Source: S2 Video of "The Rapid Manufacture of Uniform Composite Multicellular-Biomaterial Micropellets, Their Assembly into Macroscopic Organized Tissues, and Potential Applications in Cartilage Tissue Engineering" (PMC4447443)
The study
The authors culture human bone marrow mesenchymal stem/stromal cells (MSC) in chondrogenic medium, with or without "cartilage dust" (CD): lyophilized, pulverized bovine articular cartilage passed through a 40 µm strainer. They compare cultures in small microwells with conventional large pellets.

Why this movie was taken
It is the live-imaging record of the MSC+CD condition; a companion movie shows MSC alone. Each well should receive about 180 cells and about 0.83 µg CD. The PDMS microwells measure 360 x 360 x 180 µm and were treated with Pluronic to prevent cell attachment; in the standard protocol, plates are centrifuged after loading. The view is monochrome transmitted light, a single field with one whole microwell and parts of its neighbours. There is no fluorescent marker, and no label separates cells from CD. Cultures were kept at 37°C, 5% CO2 and atmospheric oxygen, without medium change. The printed clock (h:m:s) runs from 00:00:00 to 92:10:00. The frame interval is not stated and there is no scale bar.

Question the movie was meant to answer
How do the cells and the cartilage particles in each microwell behave and arrange themselves over the first 92 h of culture?

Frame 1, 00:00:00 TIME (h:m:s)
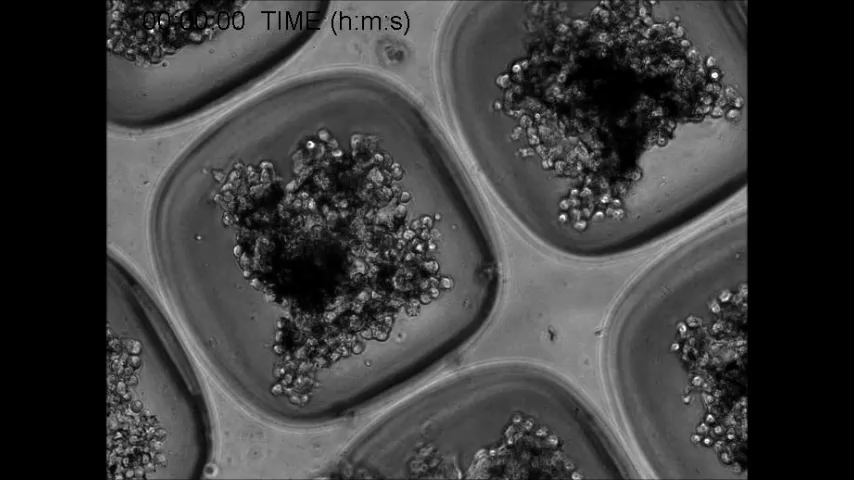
Human marrow stromal cells have just been settled together with fragments of devitalized cartilage matrix in non-adhesive wells. Pluronic denies the cells a grip on the PDMS, so their available partners are each other and the particles. In other MSC spheroids, cadherin contacts between cells increase while integrin adhesion falls [PMC5431137], and in fibroblast aggregates inhibiting Rho-kinase, which drives actomyosin contraction, slows the closing-up [PMC6308197]. A cohesive pull of that kind could turn this loose heap into a compact body, resembling the mesenchymal condensation that precedes cartilage formation. Chondrogenic medium is meant to push the cells on toward making matrix over days to weeks. The experiment asks whether the cells draw the dust into a shared aggregate, leave it outside, or are hindered by it.

At clock zero the cells are gathered but not yet compacted. Those at the margin are still round, bright-edged and individually distinct, and the aggregate has a ragged, lobed outline covering much of the well floor, with little sign of cells spreading or of a smooth, tensioned surface. Neighbouring wells hold similarly irregular heaps. The opaque patches within are very probably cartilage dust, because heaps of cells alone in the companion movie let light through almost everywhere at this time; single particles and cells still can't be separated. Cells and particles seem intermingled, an arrangement probably set by loading and settling rather than by active sorting.

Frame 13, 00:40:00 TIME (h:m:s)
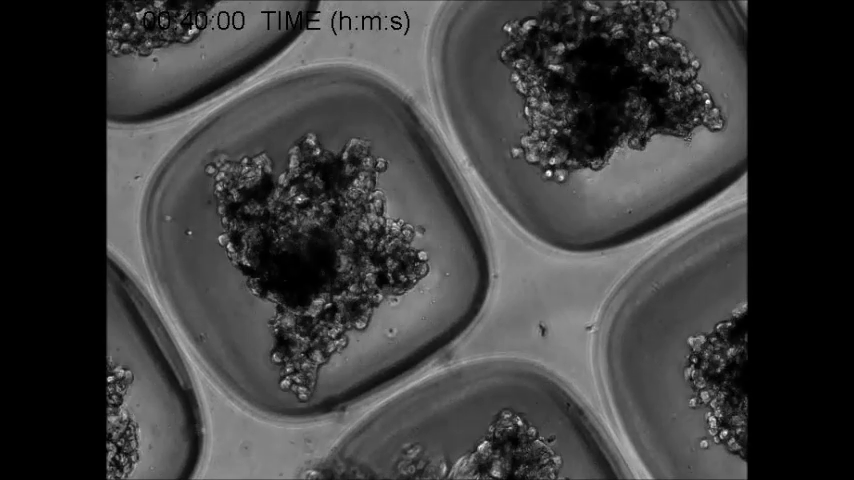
The cells have begun to behave as one cohesive, contractile aggregate. Next to the central well, a lobe of round cells is drawn about 50 µm (scaled to the nominal well size) into the main mass, mostly in the second 20 minutes. The lobe travels together, so its cells are already linked. In the central well the right flank pulls in by 10–15 µm while the lowest lobe mainly narrows, leaving pointed corners with notched or concave edges between them. That shape suggests tension across a connected network, probably actomyosin pulling through new cell-cell and perhaps cell-matrix contacts. Passive settling could contribute, but explains coordinated inward movement less well.

Marginal cells also look less individually distinct, consistent with broader contacts. The opaque material remains inside the contracting masses with no clear sorting or expulsion. The presumed dust doesn't prevent early compaction but probably slows it: the central footprint falls by only about 10%, against about 30% for a smaller heap of cells alone in the companion movie. Whether cells grip the particles or merely enclose them can't be told. Forty minutes is too soon for new cartilage matrix to explain this.

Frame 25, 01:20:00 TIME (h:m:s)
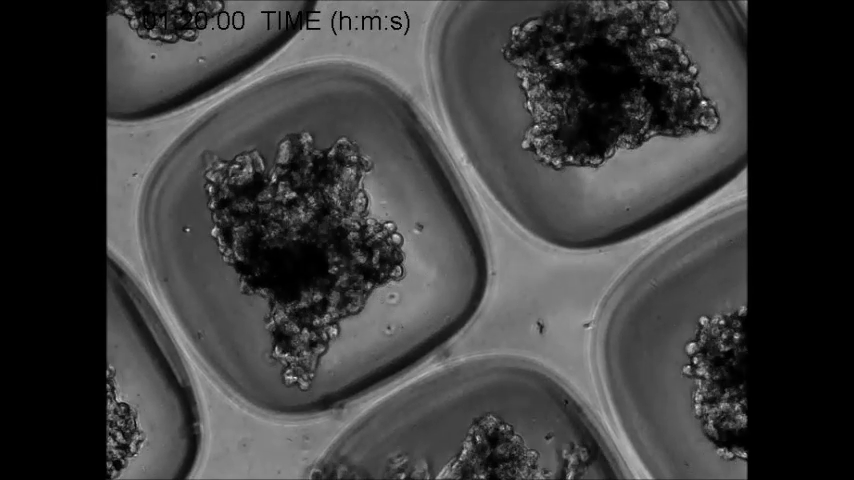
The aggregate keeps drawing itself together, but unevenly. In the central well the right flank retreats by roughly 30 µm, in pulls rather than as a steady glide, and the lowest lobe shortens slightly, while the upper left corner hardly moves. A small loose fragment that lay beside the right flank stays put as the margin withdraws. This argues against fluid flow and for force passed through linked cells, probably actomyosin tension, and shows that material not held by the aggregate can be left behind. Whether it is cartilage dust or debris is unclear.

In the neighbouring upper well, protruding marginal cells are also gathered in. Stretches of both margins are now smoother and their cell outlines harder to separate, consistent with broadening contacts and cortical tension along the surface. Cells at the right tip remain round and beaded, so compaction is incomplete. The opaque patches stay inside, with no evident sorting; their large bulk travels with the aggregate, though gripping and trapping would look alike.

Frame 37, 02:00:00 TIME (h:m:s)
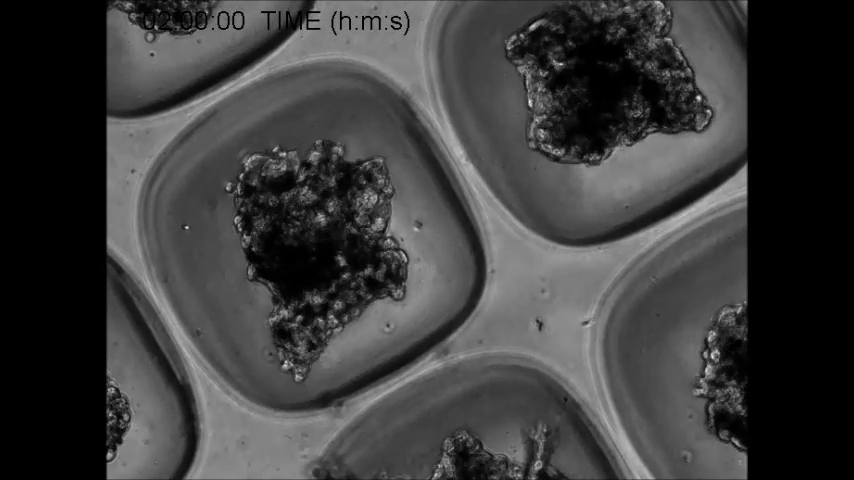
Cells in the central aggregate now rearrange as linked blocks as well as contracting. The upper left corner, which had resisted until now, lets go and draws inward by about 35 µm. The upper right flank shifts outward by roughly 25 µm, mostly between 1:30 and 1:40, while the lowest tip barely moves. The upper mass is therefore swinging and sliding over the right lobe, which closes the notch between them, more than it is shrinking. Uneven actomyosin pull on a cohesive body with little hold on the Pluronic-treated floor would probably do this. Fluid drift is less likely, since nearby loose debris stays put.

The margin between the right lobe and the tip also straightens, and aggregates in the neighbouring wells keep withdrawing with smoother edges, consistent with growing surface tension. A few round cells still protrude, so integration is incomplete. The main opaque mass remains enclosed and changes shape with its surroundings, again without visible sorting.

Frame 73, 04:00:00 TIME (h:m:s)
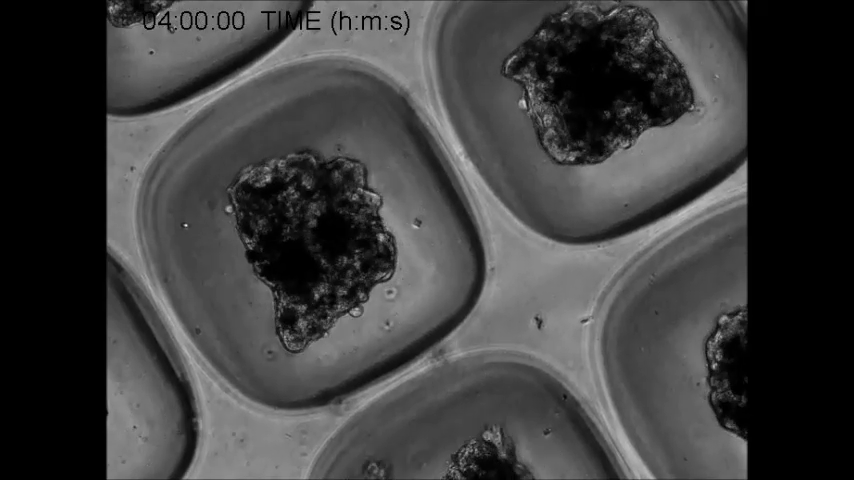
The stromal cells are now rounding their linked heap into a body with a continuous surface. In the central well the lowest lobe shortens steadily by about 25 µm, and the notch above the right lobe largely fills in. The upper mass slides back leftward by some 15–20 µm, in two steps near 2:15 and between 2:40 and 3:00, so its earlier rightward swing was partly a passing rearrangement. Beaded marginal cells give way to a smoother, unbroken edge here and in neighbouring wells. Outer cells have probably flattened against each other as adhesion and cortical actomyosin tension favour contact over exposed surface.

The opaque region changes from one broad band to two dense patches, the second emerging around 3:00. Cartilage dust has probably been carried along by cell movement: cells alone in the companion movie are already packed into a compact ball by this time yet stay translucent, so piled cells are a poor explanation for such darkness. The opaque material is still retained overall. Integration remains imperfect: a round cell bulges from the lower right margin, and a round body now lies just outside the retreating right lobe, probably left behind.

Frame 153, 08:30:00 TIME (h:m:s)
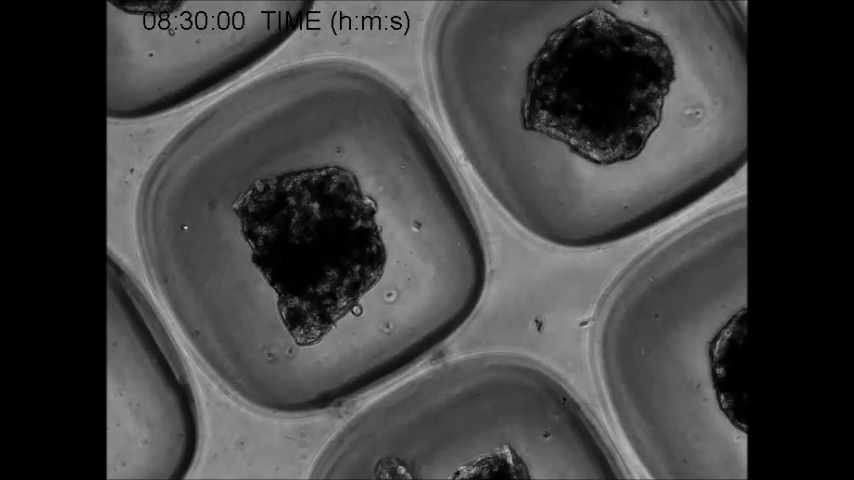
The cells keep tightening their aggregates, and the footprint now shrinks by about 18% in both fully visible wells as opacity rises, so the mass is probably rounding up and thickening as well as closing gaps. The upper neighbour narrows by 40–45 µm; its notched flank fills out, and round cells at its right tip are no longer distinct, while a loose body beside it stays put. Its pointed left corner persists until about 7:40, then by 8:30 swings downward as a dark spot near the lower edge shifts sideways. The aggregate has probably turned as a unit, as cohesive tissue pulling unevenly with little floor grip could.

The central aggregate shrinks just as much but keeps its corners: its top flattens and lowers, its lobes merge, and its longest dimension falls by about 20 µm. The two opaque patches noted earlier have joined into one broad core, so they were not lasting sorting. A paler, smoother rim around the neighbour could be cell-rich, or simply thinner. In the lower well, a small cluster smooths separately, suggesting cohesion acts only where cells touch.

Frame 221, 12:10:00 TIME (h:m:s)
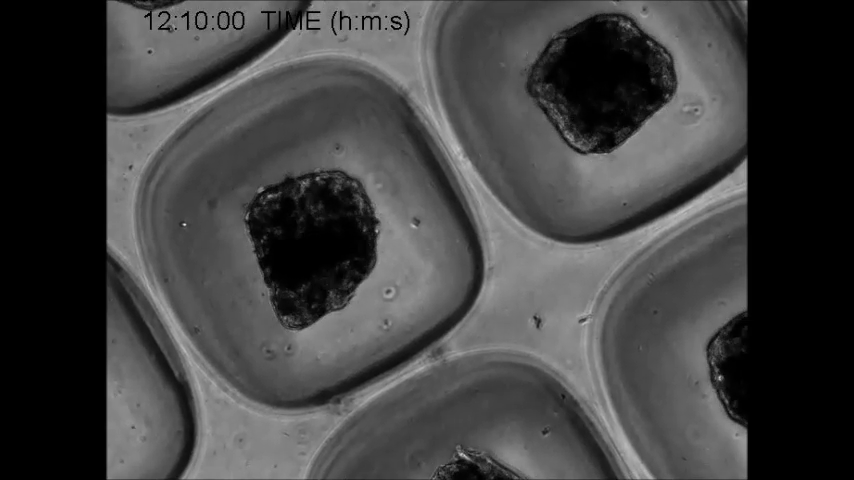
The cells continue compacting the central aggregate, which loses about 25 µm in width and in height as its upper left corner and lowest tip draw in and its top rounds. The round cell on its lower right margin stays distinct until about 10:20, then merges into the edge, while detached bodies nearby stay put. Contact probably let it adhere and be pulled in.

The upper neighbour shrinks little but turns as one body, about 25° one way until 9:40, then some 45° back. Its pale face turns with it, so that is part of the aggregate, though whether cell-rich or thin remains open. The reversal and a motionless loose body nearby make swirling medium unlikely; unbalanced pulling or crawling by surface cells is my guess.

In the lower well, the small cluster I described as separate moves toward the main mass by 9:40 and is gone from view by 10:20. It probably fused, perhaps through a link outside the field.

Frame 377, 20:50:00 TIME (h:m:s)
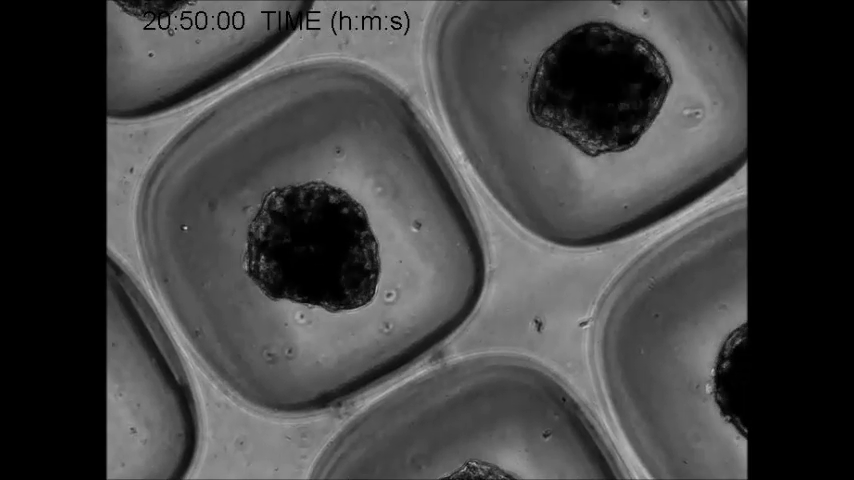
The cells have largely rounded the central aggregate into a compact spheroid. Its long axis shortens by about 20 µm while its width holds near 150 µm, and the footprint falls by a further tenth. The opaque material still fills most of the body, so the cells and presumed dust are probably stacking into a thicker mass rather than losing material. Sustained cortical tension and growing cell contact would do this; new matrix may contribute but can't be seen.

Shape change dominates until about 16:30, then slows. Between 19:30 and 20:50 the aggregate turns by roughly 40°: its flattened flank, lower tip and pale patch shift together, showing that it now moves as one body. A loose body appears where the tip had lain, either uncovered or shed, while older ones stay put.

The upper neighbour keeps rocking back and forth, with swings of roughly 50–80° after about 17:00, as its corners soften. That fits unbalanced pulling by surface cells on a floor with poor grip. No lasting sorting of opaque material is evident.

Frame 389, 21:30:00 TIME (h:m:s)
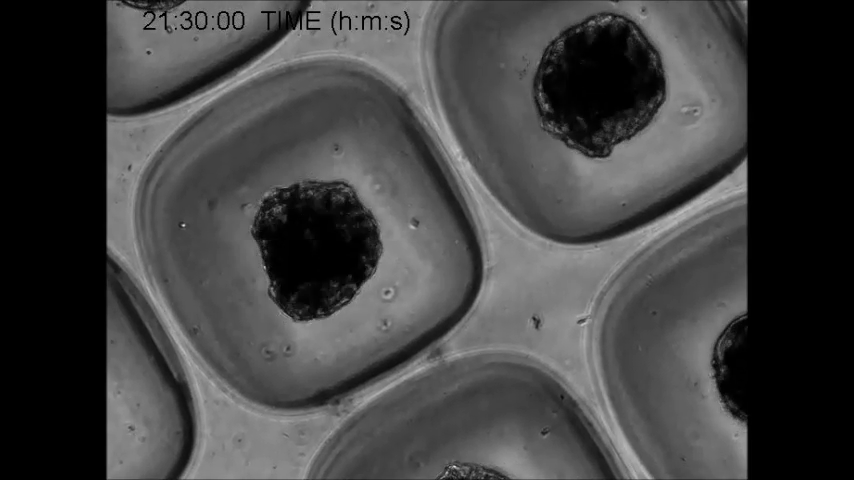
The central aggregate now turns as a coherent body more than it compacts. It rotates by roughly 55° in 40 minutes, always in the same sense, and fastest in the last 10. Its flattened flank swings from the underside to the left, and the paler patches at its edge keep nearly the same spacing as they turn with it. Cells and presumed dust are therefore firmly coupled, with no visible sorting or clear loss of size.

The upper neighbour turns the opposite way, mostly before 21:10, and its angular outline rounds except for one small knob. Opposite rotation in adjacent wells, with most loose bodies motionless, argues strongly against shared medium flow. Surface cells crawling or contracting unevenly probably supply the torque; in other spheroids, collective migration can drive rotation.

The loose body beneath the central aggregate meets the advancing margin by 21:10, then disappears from view. It may be covered or captured; its return to hiding modestly favours "uncovered" over "shed" earlier.

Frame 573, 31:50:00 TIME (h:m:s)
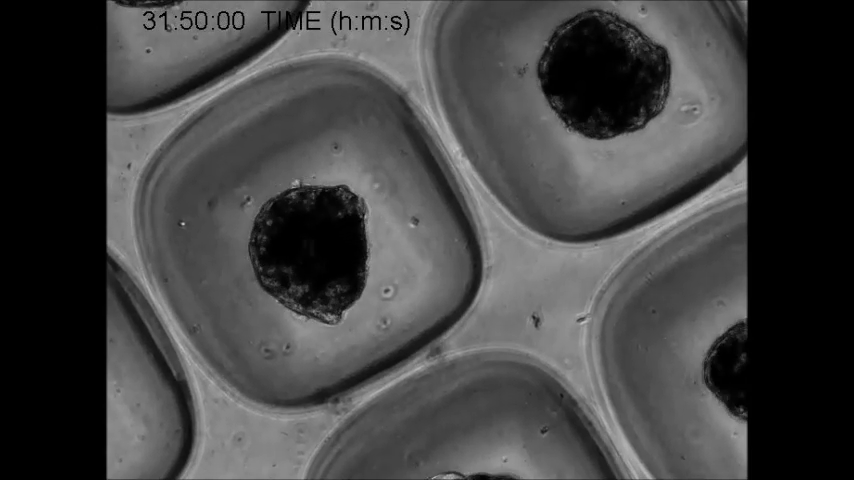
Cells in the central aggregate keep turning it as one body, but its shape has nearly stopped relaxing. The flattened flank swings from the left, under the aggregate, to the right. This is the reverse of the earlier turn and, if followed correctly, nets roughly 170°. Most comes before 26:40; it then nearly stalls until about 30:00 and resumes. The neighbour's pale shoulder travels from upper left to right, again opposite to the central aggregate. Such stop-start, reversing motion fits unbalanced traction by surface cells better than medium flow or a fixed bias.

The flat flank and its corners survive the rotation, with little loss of size, so the aggregate behaves more like a solid than a freely flowing tissue. Stiff, jammed cartilage particles may resist cortical tension, though strong cell contacts or new matrix could do the same. The neighbour, by contrast, loses its knob and rounds.

A loose body, probably the one that vanished earlier, reappears below the flank at 25:00, then is hidden again, favouring covering over capture. Sorting remains undetectable.

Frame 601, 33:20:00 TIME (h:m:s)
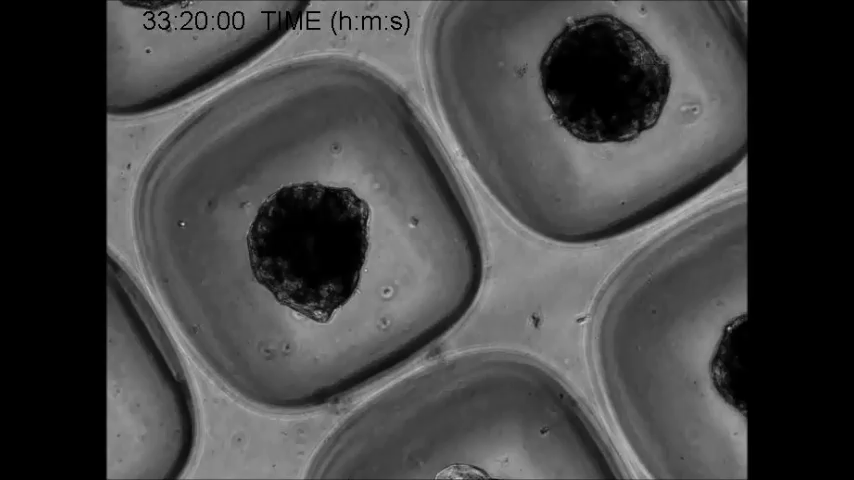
The cells now hold both fully visible aggregates at nearly constant size while each still moves as a body. The central aggregate keeps its flat flank and corners, and its lower tip swings back only about 5–10°. The earlier large turn has therefore largely stalled rather than continued, as would be expected if competing surface tractions nearly balance.

In the upper neighbour, the pale band on the right shoulder extends down the flank by 32:20 and persists as the body turns by about 15°, in the same sense as its earlier rotation. This is probably the pale face that rode over the top of the aggregate some hours before, so the same thinner or cell-richer region is being carried round. A slight out-of-plane roll may add to its apparent growth.

The lower aggregate shows a translucent cap beside dark material. The cap slips out of view, then returns from about 33:00 as the dark part leaves the field, so this body is probably turning too. The cap may be a dust-poor region, perhaps from the small cluster that apparently fused earlier. That would fit uneven starting composition, without requiring active sorting.

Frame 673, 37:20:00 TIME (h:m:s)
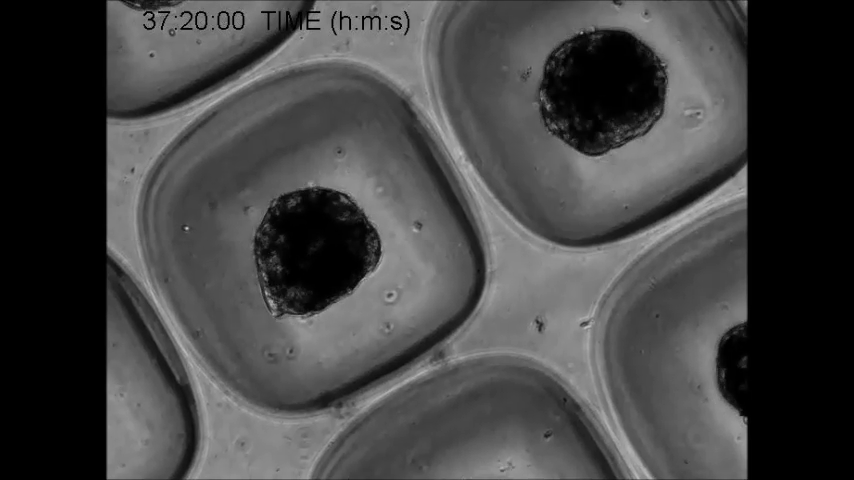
Surface cells are again turning the central aggregate as one body, so the stall I described was only a pause. Its tip swings roughly 30° toward the lower right by 35:20, hesitates until about 36:00, then sweeps some 70–75° the other way by 37:20. The tip, flat flank and pale marginal patches move together while size hardly changes, and floor debris stays put. Traction that shifts between groups of surface cells would probably do this; one fixed driving patch is harder to reconcile with the reversal.

The tip sharpens, briefly becomes a small knob, then a pale corner, so marginal cells still pull or remodel locally around a body that stays stiff. Tiny beads appear and vanish at several aggregate margins between about 34:00 and 36:00, perhaps blebbing cells.

The upper neighbour loses its pale right shoulder and shows pale patches below, consistent with turning or rolling. The lower aggregate leaves the field. No sorting or shedding of the opaque material is evident.

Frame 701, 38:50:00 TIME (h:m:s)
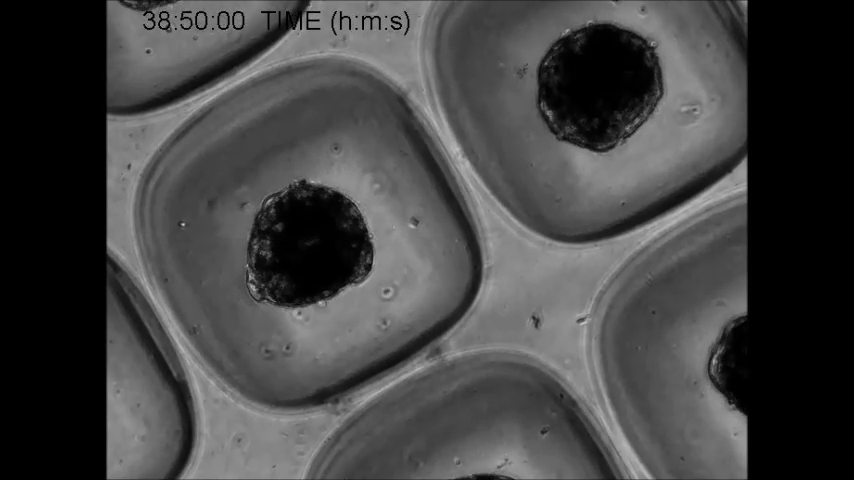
The cells have stopped turning the central aggregate fast: its large swing slows to a further 5–15° in the same sense over 90 minutes, while local activity continues at its surface. The sharp tip withdraws into a blunt corner, mainly after 37:50, and the long-lived flat flank becomes slightly more convex. Between 38:20 and 38:40 a translucent blister and a small dark knob appear on the opposite margin, and both persist. Marginal cells may be protruding or remodelling there, or a slight out-of-plane roll may have brought a hidden face into view; fading of a pale patch on another side favours some roll. Two pale bodies also emerge along the underside as the aggregate shifts slightly away, probably uncovered rather than shed.

The core barely changes, so cells and presumed dust remain coupled without visible sorting. The upper neighbour's outline smooths slightly. The lower aggregate reappears at the field edge, but field drift contributes, so this isn't firm evidence of movement.

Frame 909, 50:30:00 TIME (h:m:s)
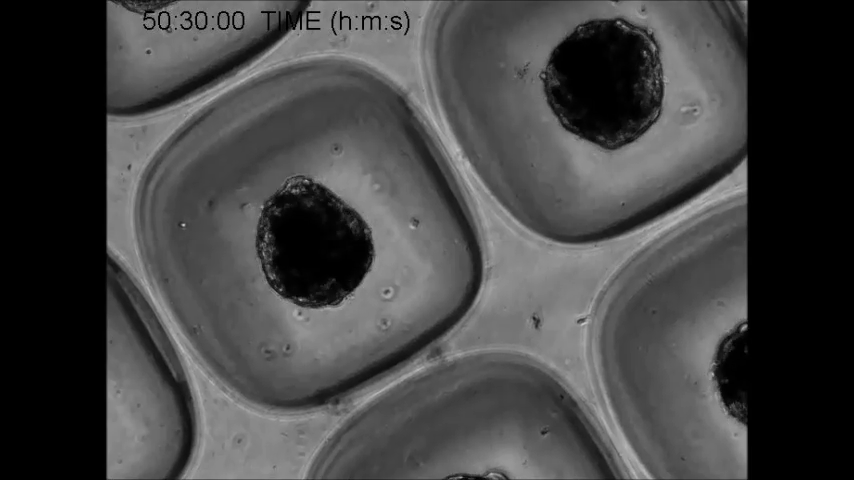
Surface cells swing the central aggregate through a large turn, then rock it, while its footprint shrinks only slightly, by about 7%. Between 38:50 and 41:40 the body turns clockwise by roughly 120°, fastest from about 39:10 to 40:00. The pale blunt corner rides from the lower left round to the upper left by 40:10 and to the top by 41:40, becoming the translucent lip seen there, so it travelled with the body rather than vanishing. The upper neighbour turns some 70° the other way at the same time, and floor debris stays put, which again favours local traction over medium flow. The lip narrows into a blunt tip by 46:40. The body then swings about 40° one way by 48:30 and back by 50:30.

From about 41:40, and more broadly by 44:40, a pale, granular rim lies along the left flank and travels with the tip during the later swing, so it belongs to the aggregate. It could be a cell-rich mantle beside denser dust, the first hint of uneven layering, but a roll exposing a thinner face would look alike. Bright beads along this flank from about 42:10 to 47:30 are probably rounded or blebbing cells.

The upper neighbour holds its size. In the lower well a translucent, lobed cap comes into view, supporting a lasting dust-poor region.

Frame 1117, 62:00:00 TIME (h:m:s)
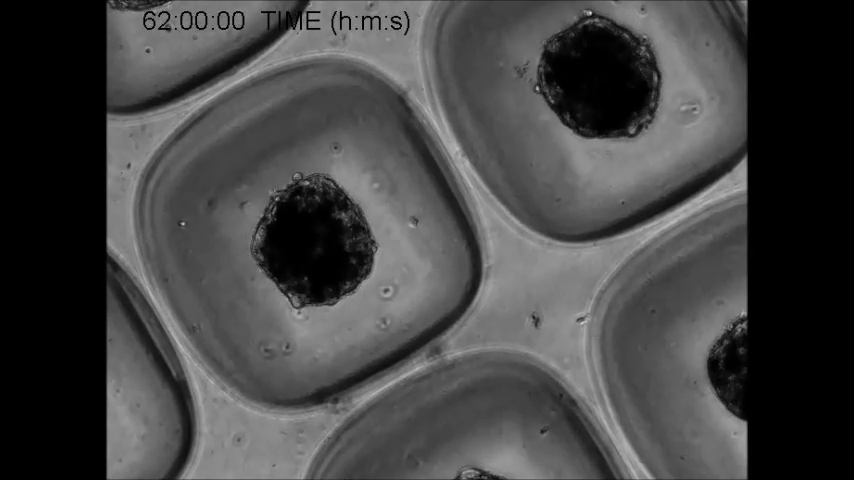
The outer cells now appear to form a more continuous covering around the opaque core of the central aggregate. The pale granular zone, earlier widest on the left, spreads across the top by 56:10. By 60:00 a thin, translucent, double-edged border follows about two thirds of the margin, up from roughly half, and it persists through the later turn. The upper neighbour shows little lasting gain. One rolled-out thin face explains the central border less well than before, favouring a cell-rich mantle over denser dust. Surface cells may be spreading along the particles, but the thin edge of a sphere or a focus change could contribute, the border barely thickens, and new matrix can't be identified.

Surface traction still turns the central body back and forth: its blunt tip swings leftward until about 58:10. A translucent corner emerges at the lower right from 56:10 and is carried to the underside in one abrupt reverse turn of about 50° between 60:50 and 61:10, then on to the lower left by 62:00, while floor debris stays put. So long quiet spells are broken by quick slips. Beads come and go at both margins, probably rounded or blebbing cells. Neither aggregate compacts clearly further, so the core probably resists cortical tension.

